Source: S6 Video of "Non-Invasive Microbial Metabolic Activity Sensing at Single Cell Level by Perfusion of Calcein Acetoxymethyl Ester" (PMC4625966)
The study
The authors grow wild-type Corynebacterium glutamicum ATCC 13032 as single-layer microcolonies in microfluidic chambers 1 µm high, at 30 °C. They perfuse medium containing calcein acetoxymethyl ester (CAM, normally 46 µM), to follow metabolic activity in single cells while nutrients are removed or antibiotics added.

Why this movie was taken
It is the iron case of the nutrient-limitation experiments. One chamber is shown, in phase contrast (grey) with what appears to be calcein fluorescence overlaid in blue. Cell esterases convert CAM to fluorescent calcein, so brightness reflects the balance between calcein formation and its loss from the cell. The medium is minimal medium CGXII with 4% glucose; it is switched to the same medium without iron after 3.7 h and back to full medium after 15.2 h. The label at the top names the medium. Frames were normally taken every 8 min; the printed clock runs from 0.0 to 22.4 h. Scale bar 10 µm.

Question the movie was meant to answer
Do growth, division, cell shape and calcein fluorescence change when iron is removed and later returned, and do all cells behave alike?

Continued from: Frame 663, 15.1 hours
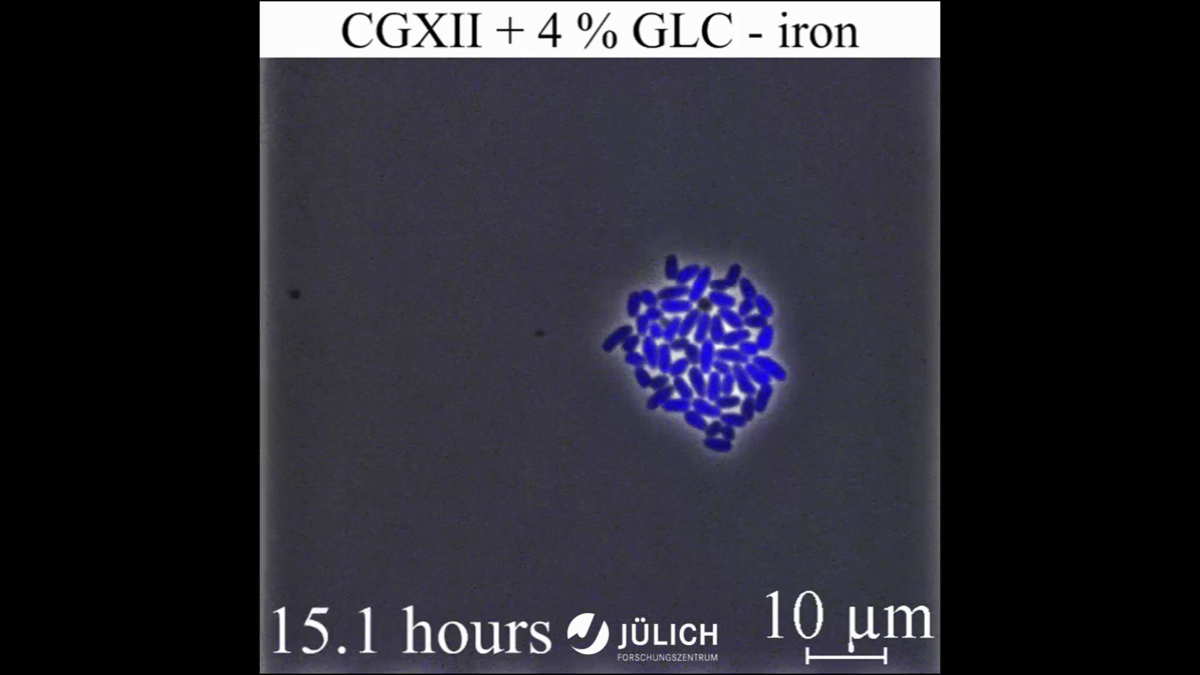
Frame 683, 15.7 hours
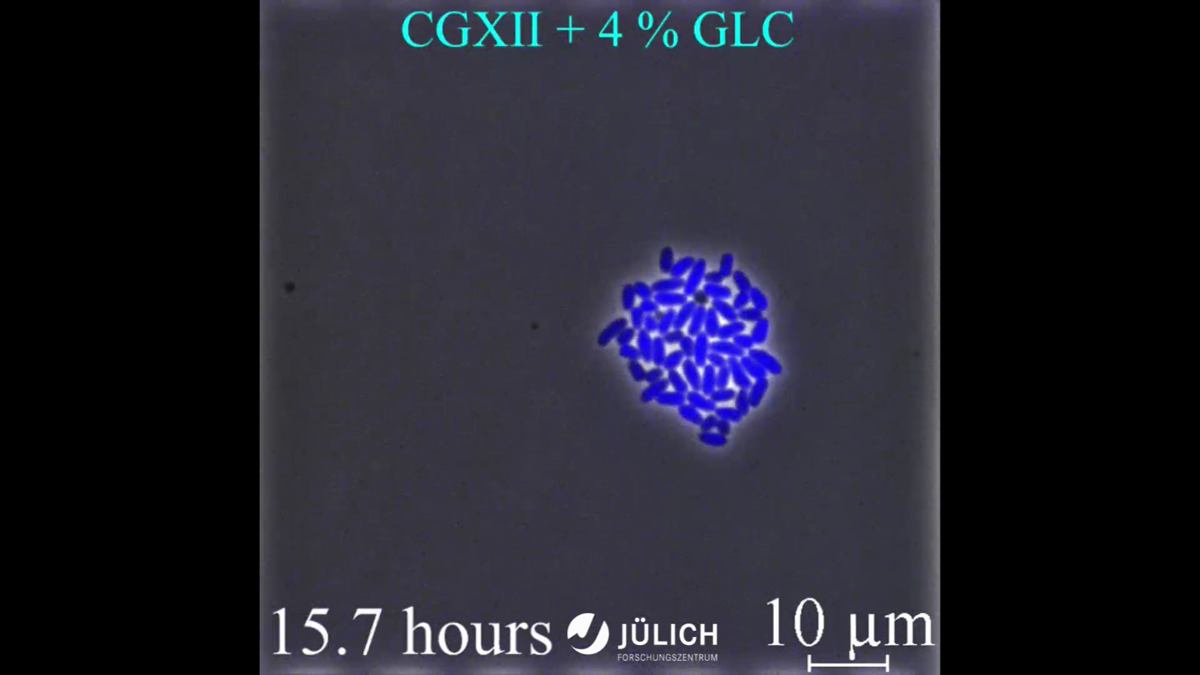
The colony has not yet resumed visible growth about half an hour after iron returned. It still holds about 56 rods in nearly the same footprint, and I see no clear new snap. The upper-right outer daughter settles a little more upright, while the suspected snap at the lower-left edge does not become a clear separation. This lag is too short to rule out recovery: cells must import iron, rebuild haem and iron-sulfur proteins, then elongate before dividing. In other work, the iron-sensing repressor DtxR controls a large group of iron-transport genes (PMC1382209), so iron-starved cells have probably already switched uptake on.

Calcein stays nearly steady through 15.6 h, then rises by about 40% in one imaging step at 15.7 h, in most rods at once. Cell outlines stay equally sharp, so this is not focus. Calcein also jumped when iron was removed, and in a chamber that lost only protocatechuate (S5), so the shared trigger is probably CAM arriving with the new medium and not iron itself. The upper-edge and outermost left rods remain relatively dim, so cell-to-cell differences persist.

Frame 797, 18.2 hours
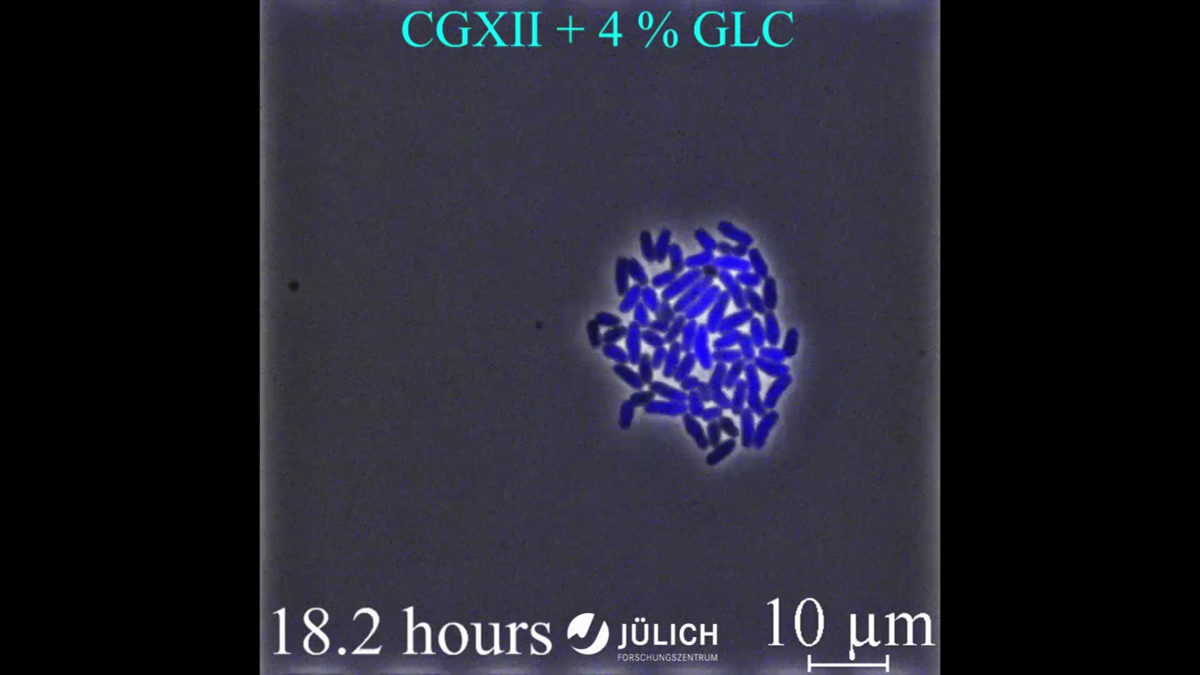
Returned iron has released the colony from its growth limit. Little changes through 16.5 h, over an hour after resupply; then growth speeds up several-fold, to a doubling time near 2.5 h by 17-18 h. Rods lengthen first and divide afterwards: the right-edge rod snaps by about 16.7 h, the long-undivided outermost left rod by 17.3 h, the upper-left edge rod into a V by 17.7 h, and a lower-left rod by 18.2 h. The combined cell area grows by about half while the count rises only from about 56 to 69, so the average rod becomes roughly 30% larger. The footprint expands by about 50%, against 17% in the last 2.8 h without iron. Iron limitation is now much the likelier cause of the slowdown. The lag probably reflects iron uptake and rebuilding of haem and iron-sulfur enzymes.

Calcein peaks near 15.9 h and has lost about 15% by 16.4 h, before growth quickens, so dilution cannot explain the first part of the fall; the boost from the medium change is probably fading. It then keeps falling as growth resumes, most strongly in edge rods, including dividing ones, while central rods stay bright. Dim here therefore does not mean inactive. Neighbour glow may exaggerate the centre-to-edge difference.

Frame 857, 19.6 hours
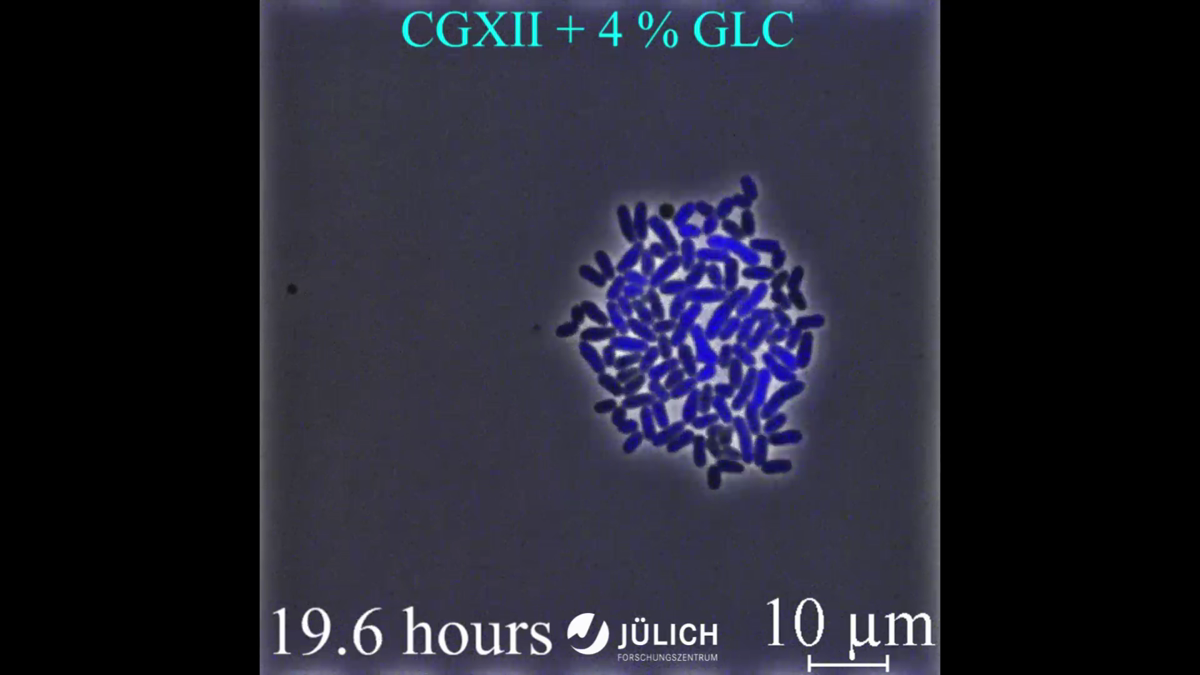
The colony is approaching its pre-starvation pace. From 18.2 to 19.6 h its footprint and combined cell area grow by about 50%, a doubling every 2.3 h or so, and division now catches up with elongation, since the count rises faster than the area. Upper-edge rods snap by 18.4-18.6 h, lower-edge rods around 18.9-19.0 h, and outermost left and right-edge rods by 19.6 h. Septation and snapping work as before, so the iron limit was reversible for most cells, probably because respiration and iron-sulfur enzymes have been rebuilt. Expansion also pushes the calcein-free dark body from inside the colony to its upper edge.

Recovery is not uniform: two long parallel rods below that body stay undivided until 19.2 h and are replaced by shorter, angled rods by 19.6 h, whereas the brightest long rod beside them still forms an almost straight line without a snap. Another bright central rod looks swollen at one end, perhaps an overlap or a delayed division.

Calcein keeps falling, now in the interior too, but the relative spread between rods widens. The brightest rods being long and late to divide fits dilution by growth, though slower export could also keep them bright.

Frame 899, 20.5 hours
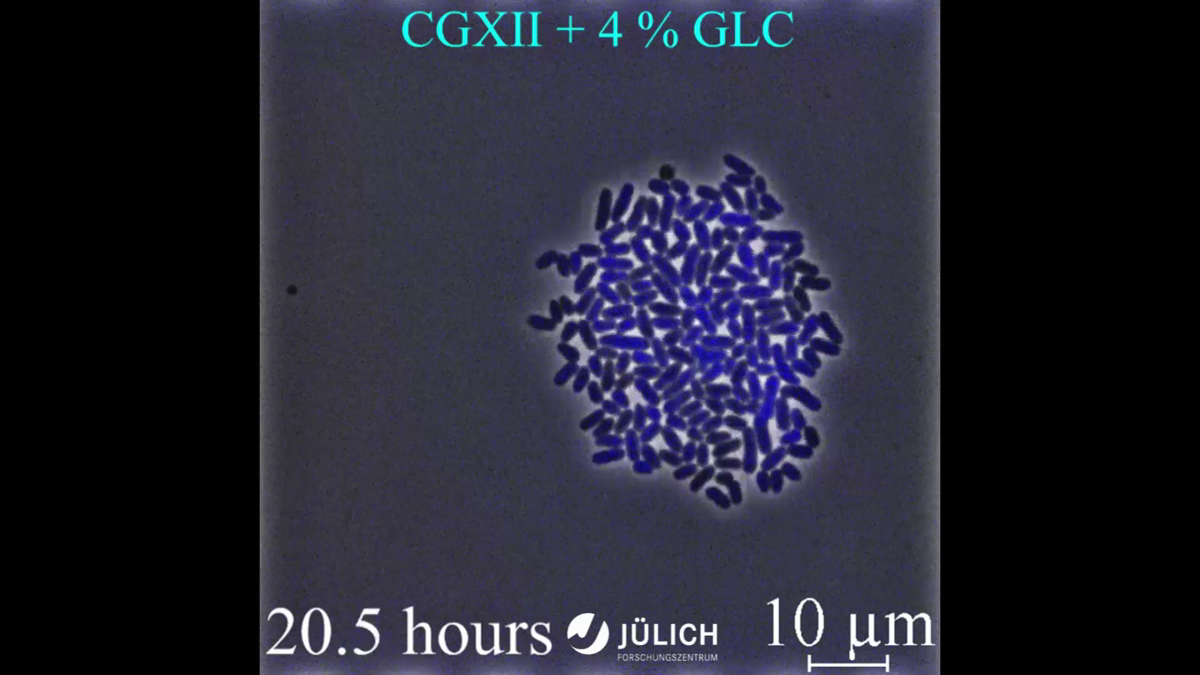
The colony keeps proliferating, now more than 5 h after iron returned. Its footprint and cell area grow by about 40% in 0.9 h, a doubling in roughly 2 h, so the rebound is sustained and not just a release of delayed septa. Divisions are spread through the interior as well as the rim: by 20.4 h the upper-left V has become a short zigzag of daughters, and short rods fill the lower half.

The late dividers are catching up. The brightest long rod near the upper edge bends to a right angle by 19.8 h, as a snap would do. The swollen bright central rod gives way to shorter rods after 20.0 h, favouring delayed division or overlap over permanent damage. One long, bright rod at the lower right remains.

Calcein keeps falling, by about a quarter, and the interior evens out as bright long cells are lost. Dilution by growth alone would give about this drop, although a noisier image late on makes the exact value uncertain. Dim edge cells still divide.

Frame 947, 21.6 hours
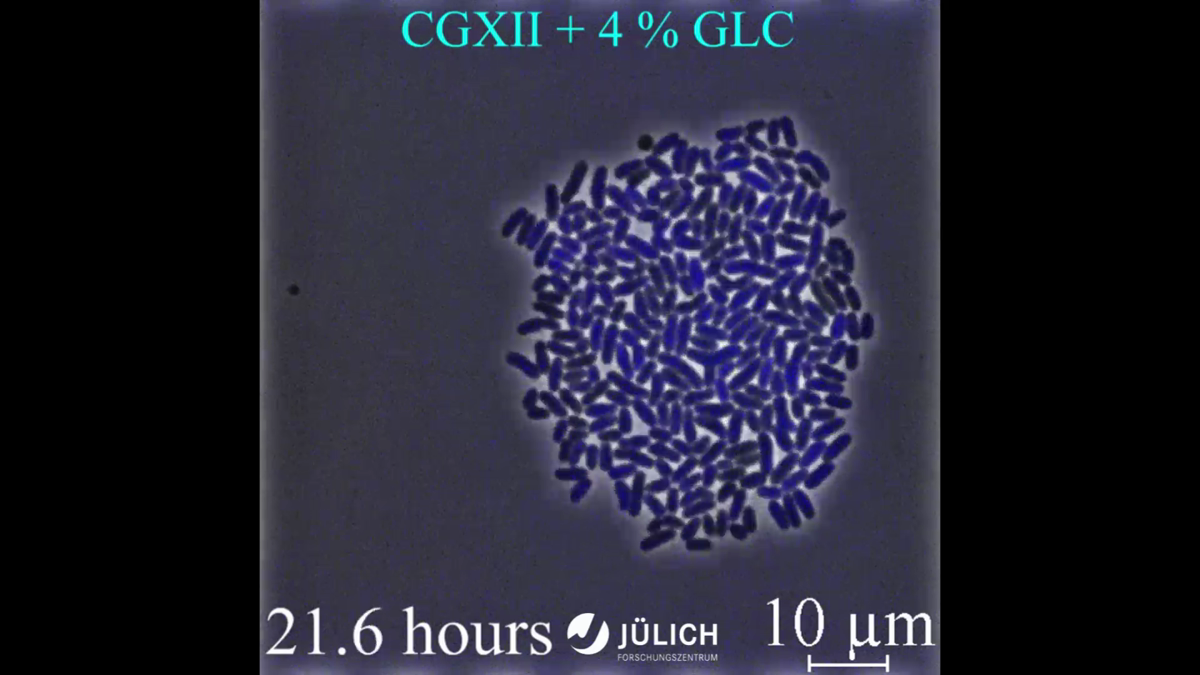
The colony keeps growing exponentially, now more than 6 h after iron returned, and it is still accelerating. Its footprint expands by roughly 60% in 1.1 h and its cell area by 55%, a doubling every 1.7 h or so, so neither nutrient supply nor crowding appears to limit it yet. At the upper-right tip, a rod snaps by 20.8 h and its group becomes a row of short rods by 21.6 h. The upper-left zigzag closes into a stack of parallel rods, as the founding sisters folded: envelope links probably still hinge the daughters while they lengthen.

Calcein keeps falling, though more slowly than the cells grow, so some new calcein is probably still being made. The bright central patch largely disappears by 21.6 h, leaving interior and edge more alike. Dilution by growth is probably the main cause, though faster export would look similar. The bright long rod at the lower right persists to at least 21.1 h, then can no longer be picked out by brightness. A dim upper-left edge rod is also long, which weakens my link between late division and high calcein; brightness therefore remains a poor measure of an individual cell's growth.

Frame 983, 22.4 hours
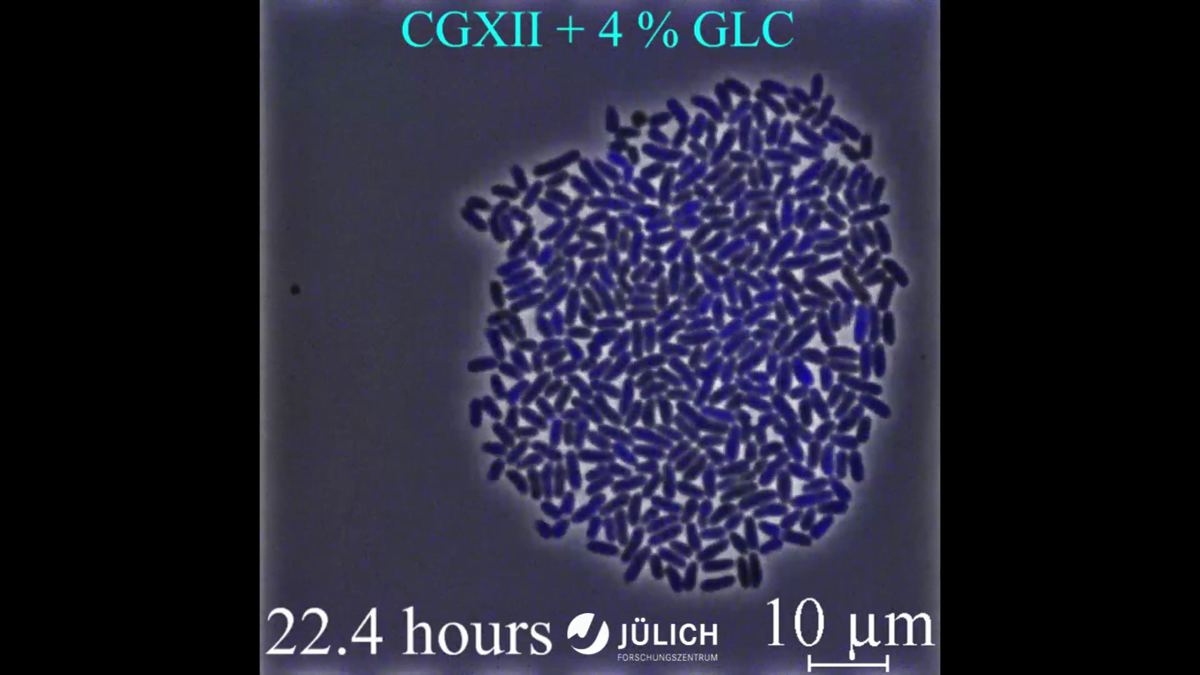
The colony ends the movie still growing exponentially, 7 h after iron returned. Its cell area rises by roughly 40% in 0.8 h, a doubling in about 1.6 h, at least as fast as before iron removal, and neither crowding nor supply visibly limits it. Rods snap at the lower edge by 21.7 h and at the upper-right tip by 21.9 h, and short daughters splay around the dark body by 22.2 h. The upper-left stack opens into angled rods again. One long upper-left edge rod swings nearly flat without visibly separating, so division timing still varies.

Calcein falls further and becomes more even, probably through dilution or export. One interior rod on the right stays bright from about 21.7 h and is short and plump by 22.4 h, perhaps after dividing, so differences in net dye accumulation persist.

Overall, iron removal slowed growth after a delay of a few hours, probably once carried-over iron was diluted, and its return reversed this after about an hour's lag. Rods stayed rod-shaped and kept snapping, but they became smaller without iron and larger on recovery before dividing. Calcein did not report growth rate: it jumped at both medium changes, and dim cells divided as well as bright ones.

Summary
*Corynebacterium glutamicum* elongates, septates and snaps into V-shaped daughters, while esterases turn CAM into calcein that the cells partly retain. On full medium, two founders become eight rods by 3.9 h and combined cell area doubles in about 1.9 h. After iron removal at 3.7 h, division keeps a 2 h pace to 21 rods at 6.7 h, but elongation begins to ease after about 5 h. Growth then slows strongly: about 38 rods at 9.3 h, 50 at 12.1 h and 56 at 14.9 h, with an area doubling time of 10 h or more. Carried-over iron is probably shared among descendants until respiratory and iron-sulfur enzymes limit biosynthesis. After iron returns at 15.2 h, little changes until about 16.5 h. Rods then lengthen, and afterwards divide; from 18.2 to 22.4 h the footprint expands about fivefold, and area doubles in about 1.6 h at the end. The lag probably covers iron uptake and enzyme rebuilding. Calcein falls by more than half before iron removal, jumps at both medium changes, holds roughly steady but diverges between cells during starvation, and falls from about 16 h to its lowest level.

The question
Growth and division clearly slow without iron and recover afterward (3.9, 14.9, 18.2 and 22.4 h). Cells stay rod-shaped, but average cell area drops by about a fifth from 6.7 to 12.1 h and rises by about a third from 14.9 to 18.2 h. Cells do not behave alike: division timing and calcein vary, although unevenness already existed at 3.7 h. I find no lysed rod up to 17 h, unlike the study's S8 movie. Calcein changes but does not simply report iron: the jump at 3.9 h also occurs in chambers losing only protocatechuate (S5) or glucose (S11), so it probably comes with the medium change. Other movies help with causes. A second iron-free chamber (S7) slows, recovers and brightens at the same times; colonies on constant medium (S1) or without protocatechuate (S5) keep growing at this size and far beyond, which argues against crowding.

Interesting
Starved rods become small, then lengthen before dividing rapidly. Iron shortage may slow elongation more than septation, with recovery resetting division size. I am fairly confident of the size change, less of its cause. Tracking lineages with a labelled septal protein and polar-wall dye would test this.

Strong slowing starts only about 3 h after removal, after roughly 1.3 doublings of cell area. Inherited iron probably buffers growth, though trace iron in the medium could contribute. The organism has a probable ferritin and a Dps homologue under DtxR control (PMC1382209). I am moderately confident. Varying iron preloading and deleting ferritin or Dps would show whether reserves set the delay.

Calcein starts to fall within an hour of iron's return, before growth quickens, so the first part is not dilution; a fading CAM boost is likelier. Later, cell area grows sevenfold while brightness falls about fivefold, so dilution could account for most of the loss. Iron can quench calcein in animal cells (PMC5773836), but S5 dims as far without any iron change, so iron is not needed. I am confident of the dimming, less of its mechanism. Swapping syringes of identical medium, with and without fresh CAM, would separate delivery from physiology.

